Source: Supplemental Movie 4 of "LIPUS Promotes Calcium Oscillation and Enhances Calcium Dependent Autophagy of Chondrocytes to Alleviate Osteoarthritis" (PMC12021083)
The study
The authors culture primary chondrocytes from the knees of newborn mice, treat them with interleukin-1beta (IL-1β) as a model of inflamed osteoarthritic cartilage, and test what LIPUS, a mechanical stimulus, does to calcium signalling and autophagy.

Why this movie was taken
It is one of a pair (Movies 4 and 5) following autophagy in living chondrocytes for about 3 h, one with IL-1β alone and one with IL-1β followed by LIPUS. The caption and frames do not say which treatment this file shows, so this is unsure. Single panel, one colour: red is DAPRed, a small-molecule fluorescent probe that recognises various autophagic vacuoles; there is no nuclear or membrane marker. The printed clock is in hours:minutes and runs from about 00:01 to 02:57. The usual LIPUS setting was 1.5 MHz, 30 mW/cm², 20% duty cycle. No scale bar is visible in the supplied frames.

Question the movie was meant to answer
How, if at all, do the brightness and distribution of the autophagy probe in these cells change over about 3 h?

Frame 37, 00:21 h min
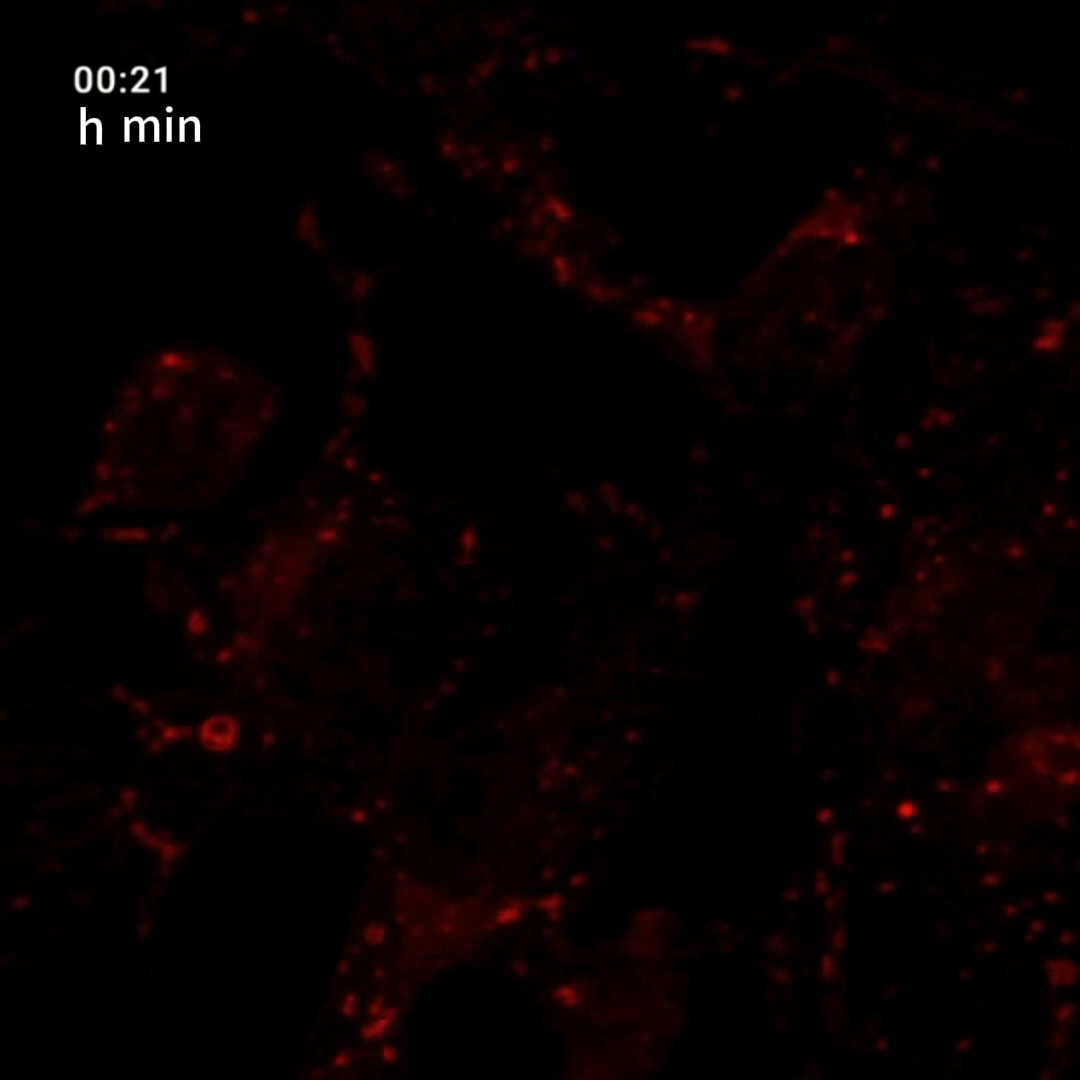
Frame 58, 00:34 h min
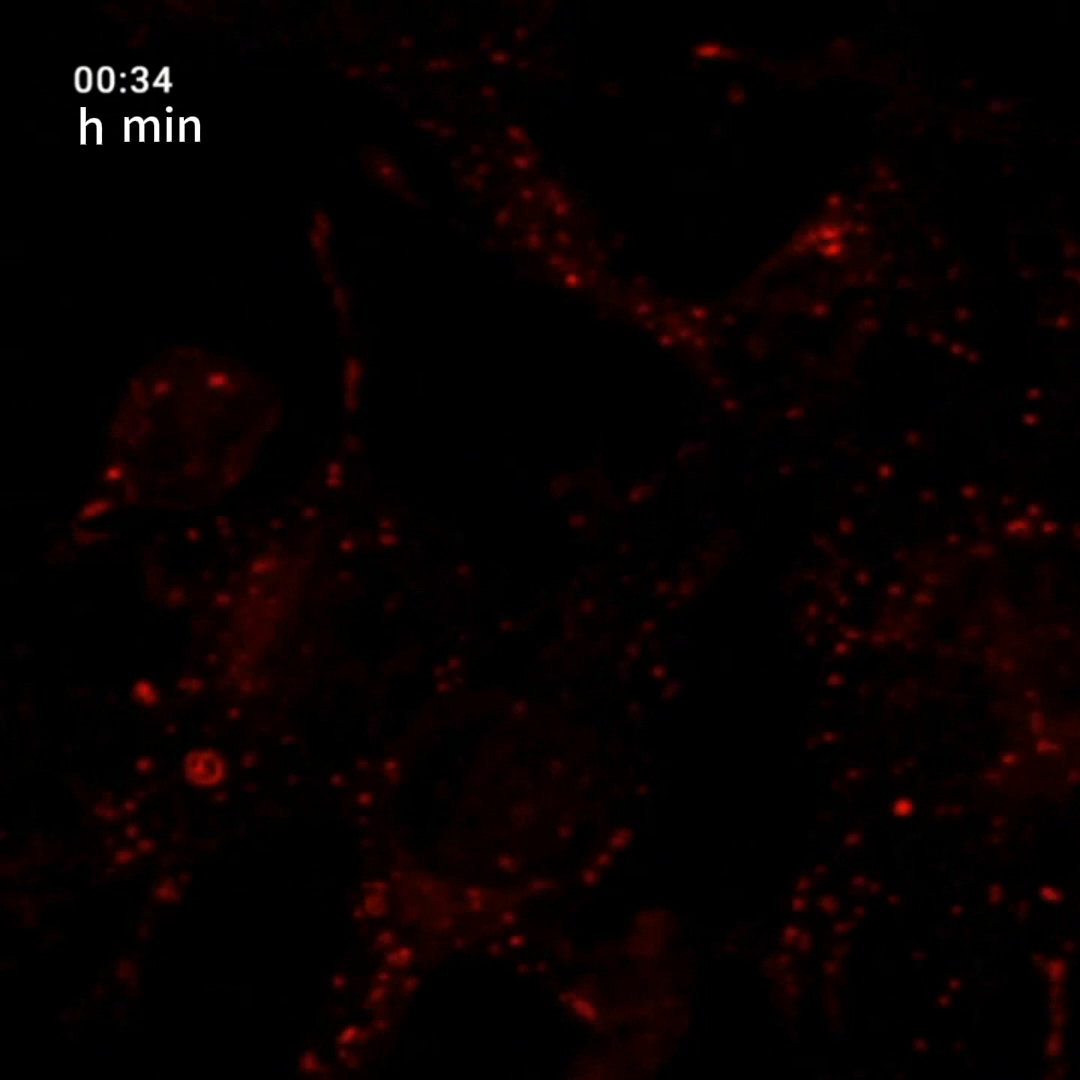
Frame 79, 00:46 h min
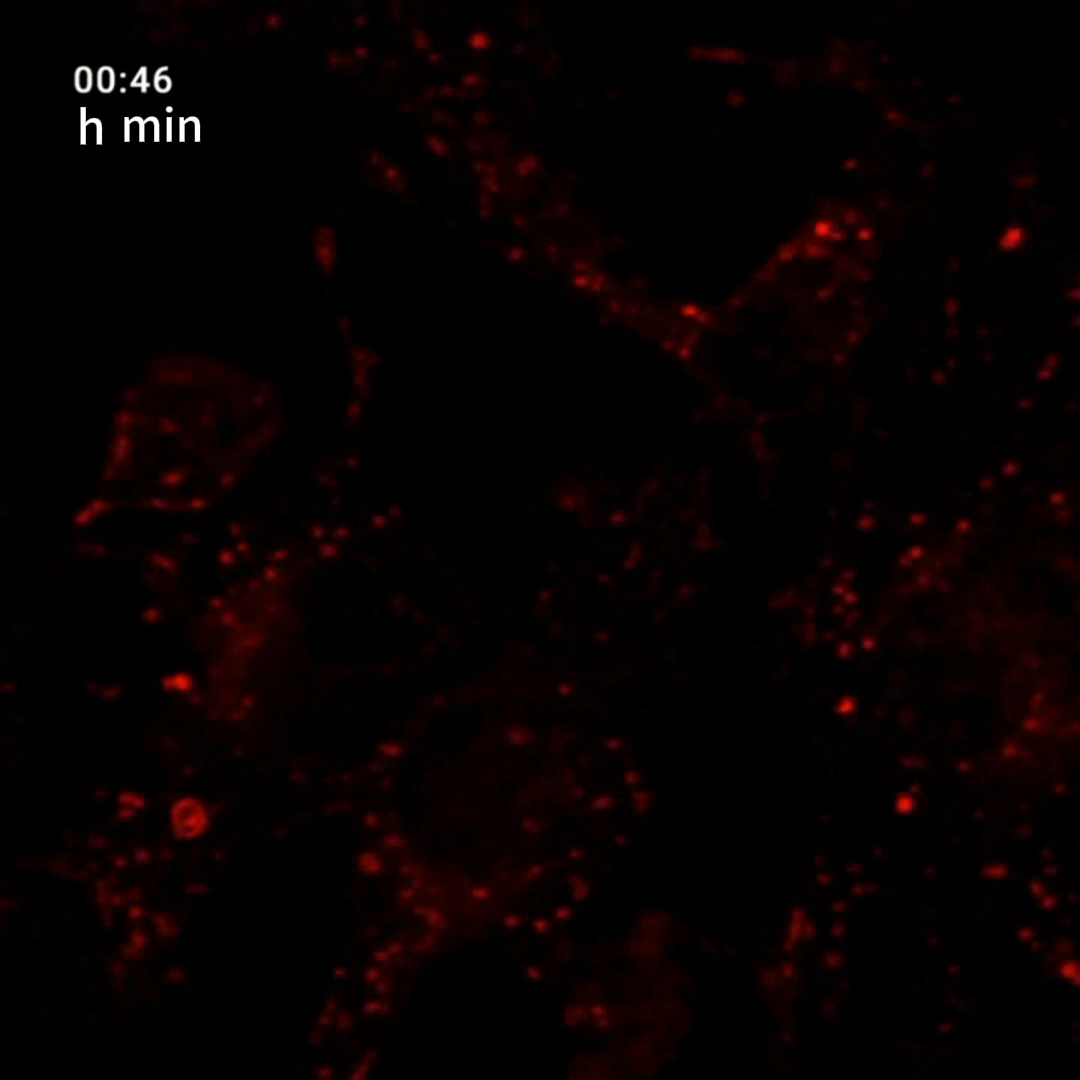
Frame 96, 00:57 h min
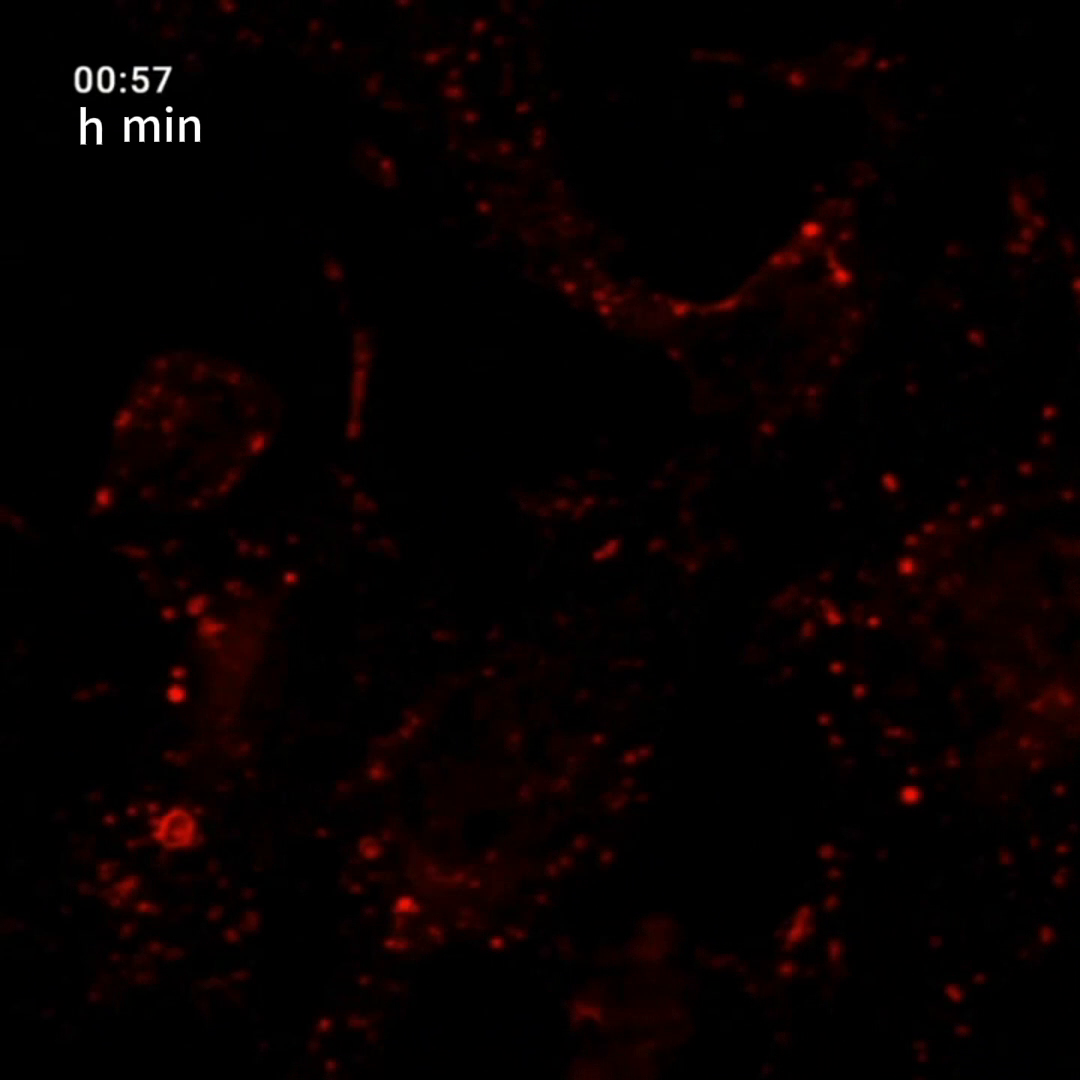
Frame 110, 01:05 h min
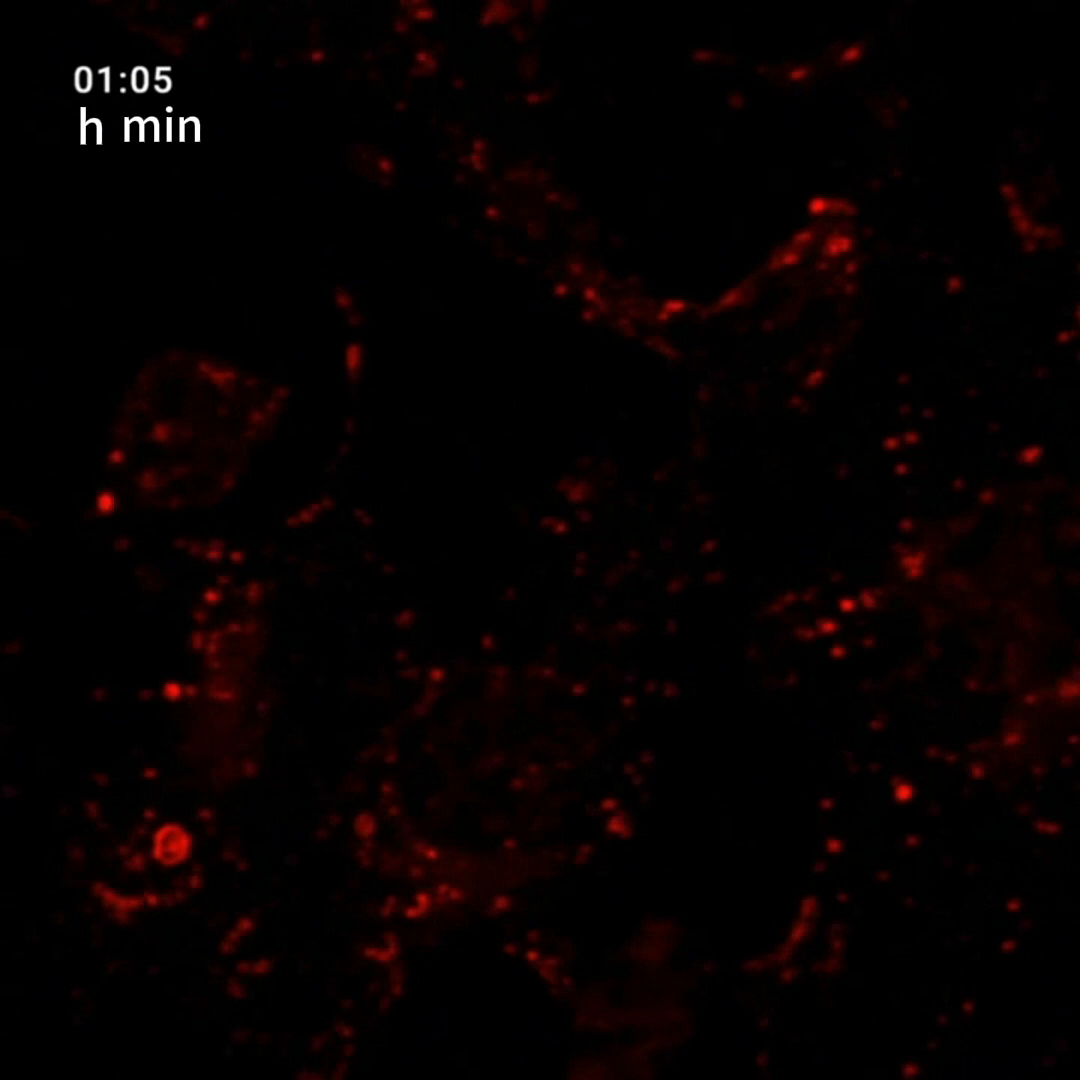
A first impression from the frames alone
A second large compartment appears to follow a similar course, later and more slowly. The smaller body is a dim disc with a hint of a rim in early close-ups (about 00:09 to 00:25). It becomes an even disc around 01:00 to 01:50, and by 02:24 to 02:57 it is clearly brighter and compact. The largest body reached its filled, bright state more than an hour earlier. Two bodies brightening at different times in one field argue against a single illumination or loading change as the cause. They suggest that each compartment has its own maturation timing. The notes follow this body's position and contacts but not its long, slow brightening.

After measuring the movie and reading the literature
Second body brightens, but never shrinks or fills
In a dish where one large ring-shaped body fills in and shrinks, a smaller round body stays a solid disc of nearly constant size and only gets brighter over three hours, at rates that many neighbouring spots match, so it does not repeat the large body's course.

The claim was that a second, smaller body repeats the course of the field's largest one, later and more slowly: dim rim, even disc, bright compact ball. The evidence is one small and one large body in one movie.

What came out against it comes first. The small body shows no ring. My first ring measure was poor, since it overlooked the large body's own off-centre ring in the opening half hour. A better one, the darkest interior point over the rim, finds the ring in 29 of 35 early images of the large body, in 30 of 35 when that body is shrunk to the small one's size, and in 1 of 35 images of the small body. Nor does the small body become compact: its diameter starts and ends at about 21 pixels, and its late profile is a nearly even scaling of the earlier one. Meanwhile the large body shrinks from 34 to 24 pixels and reaches the display ceiling at about 75 minutes.

What stands is the brightening. The small body gains about 2.9-fold in integrated signal, in an early rise, a plateau and a second rise after 140 minutes. Its identity at frames 45-73 rests on position.

The first reader is right that one uniform lighting or loading change cannot explain both bodies: the curves differ, and a dim static patch fades meanwhile. But it does not follow that each compartment keeps its own maturation time. Bright puncta across the field gain about 1.7-fold, and spots brightening at least as fast as the small body number 7 of 17, 37 of 63 and 6 of 22 in the three periods. Against this ordinary reading, its last rise comes while field-wide puncta are flat. Yet puncta near it also rise about 30% then, so shared uptake, focus and local delivery are not separable. Late contacts with small puncta give no clear step.

Acidity, protease activity and depth are untested. That dye loaded beforehand keeps moving into vesicles is inference from falling diffuse and rising punctate signal.

Fig. 3I shows this field as IL-1β alone; the paper calls its signal 'without significant change' and follows no single body. Ring and non-ring staining is described for sister dyes, and rising vesicular DAPRed is published. In Movie 5 two large bodies were changing clusters; other ring-like hits there were not followed.

The remaining novelty is one trace of one body, most simply uneven probe uptake.

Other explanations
1) Same ring-to-filled-to-compact course, delayed (first reader): about 0.05. Against: ring test 1 of 85, no lasting shrinkage. A ring stage before filming or below resolution cannot be excluded.
2) B-specific late delivery, by fusion or trafficking: about 0.15. For: puncta touch B at frames 256-259 and near 284-298; late rise against a flat field. Against: no clear step at contacts, and local top-10 puncta also rise ~30%.
3) Focus or axial drift for the late rise: about 0.13. For: single plane, B moves ~180 px, local puncta brighten together in the last 20 min. Against: diameter steady, profile scales evenly, whole-field sharpness index 0.058-0.066. Not separable without z data.
4) Illumination, gain or loading alone, identical for all: about 0.02. A and B differ in time course, and a dim near-static patch falls from ~22 to ~11. The first reader is right that no single uniform change suffices.

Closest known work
PMC5947577 (opened, passages), nearest: sister dyes; DAPGreen shows 'ring' signals at near-constant brightness, DALGreen never forms rings and brightens with acidity. Same: ring and non-ring stained bodies. Differs: other dyes, HeLa/MEF, no single-body time course in the passages read.
PMC10373127 (opened, passages): DAPRed in A549 cells, vesicular fluorescence rises over hours after treatment, control flux about flat. Differs: whole cells.
PMC9203271 (opened, passages): macropinosomes shrink to ~20% of volume while dextran brightens ~50%. Resembles A, not B.
PMC8732932, PMC7314991 (abstracts in search only).
Left as new: only one single-body DAPRed trace, a solid disc brightening in two phases in one IL-1β-treated culture.

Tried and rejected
Core/rim ratio as ring test: it missed A's early ring, replaced by interior-minimum test with a size-matched control. First automatic track of B drifted before frame 70 and after 290; reseeded. Fixed-aperture trace slipped off B at frames 242 and 291, so centroid values are used. First slope run failed and counted clock digits as tracks; redone with clock masked, then with A and B excluded. Reference body D lost mid-movie, unusable as a late control. A 'third ring' at frames 83-119 is a cluster of puncta that disperses.

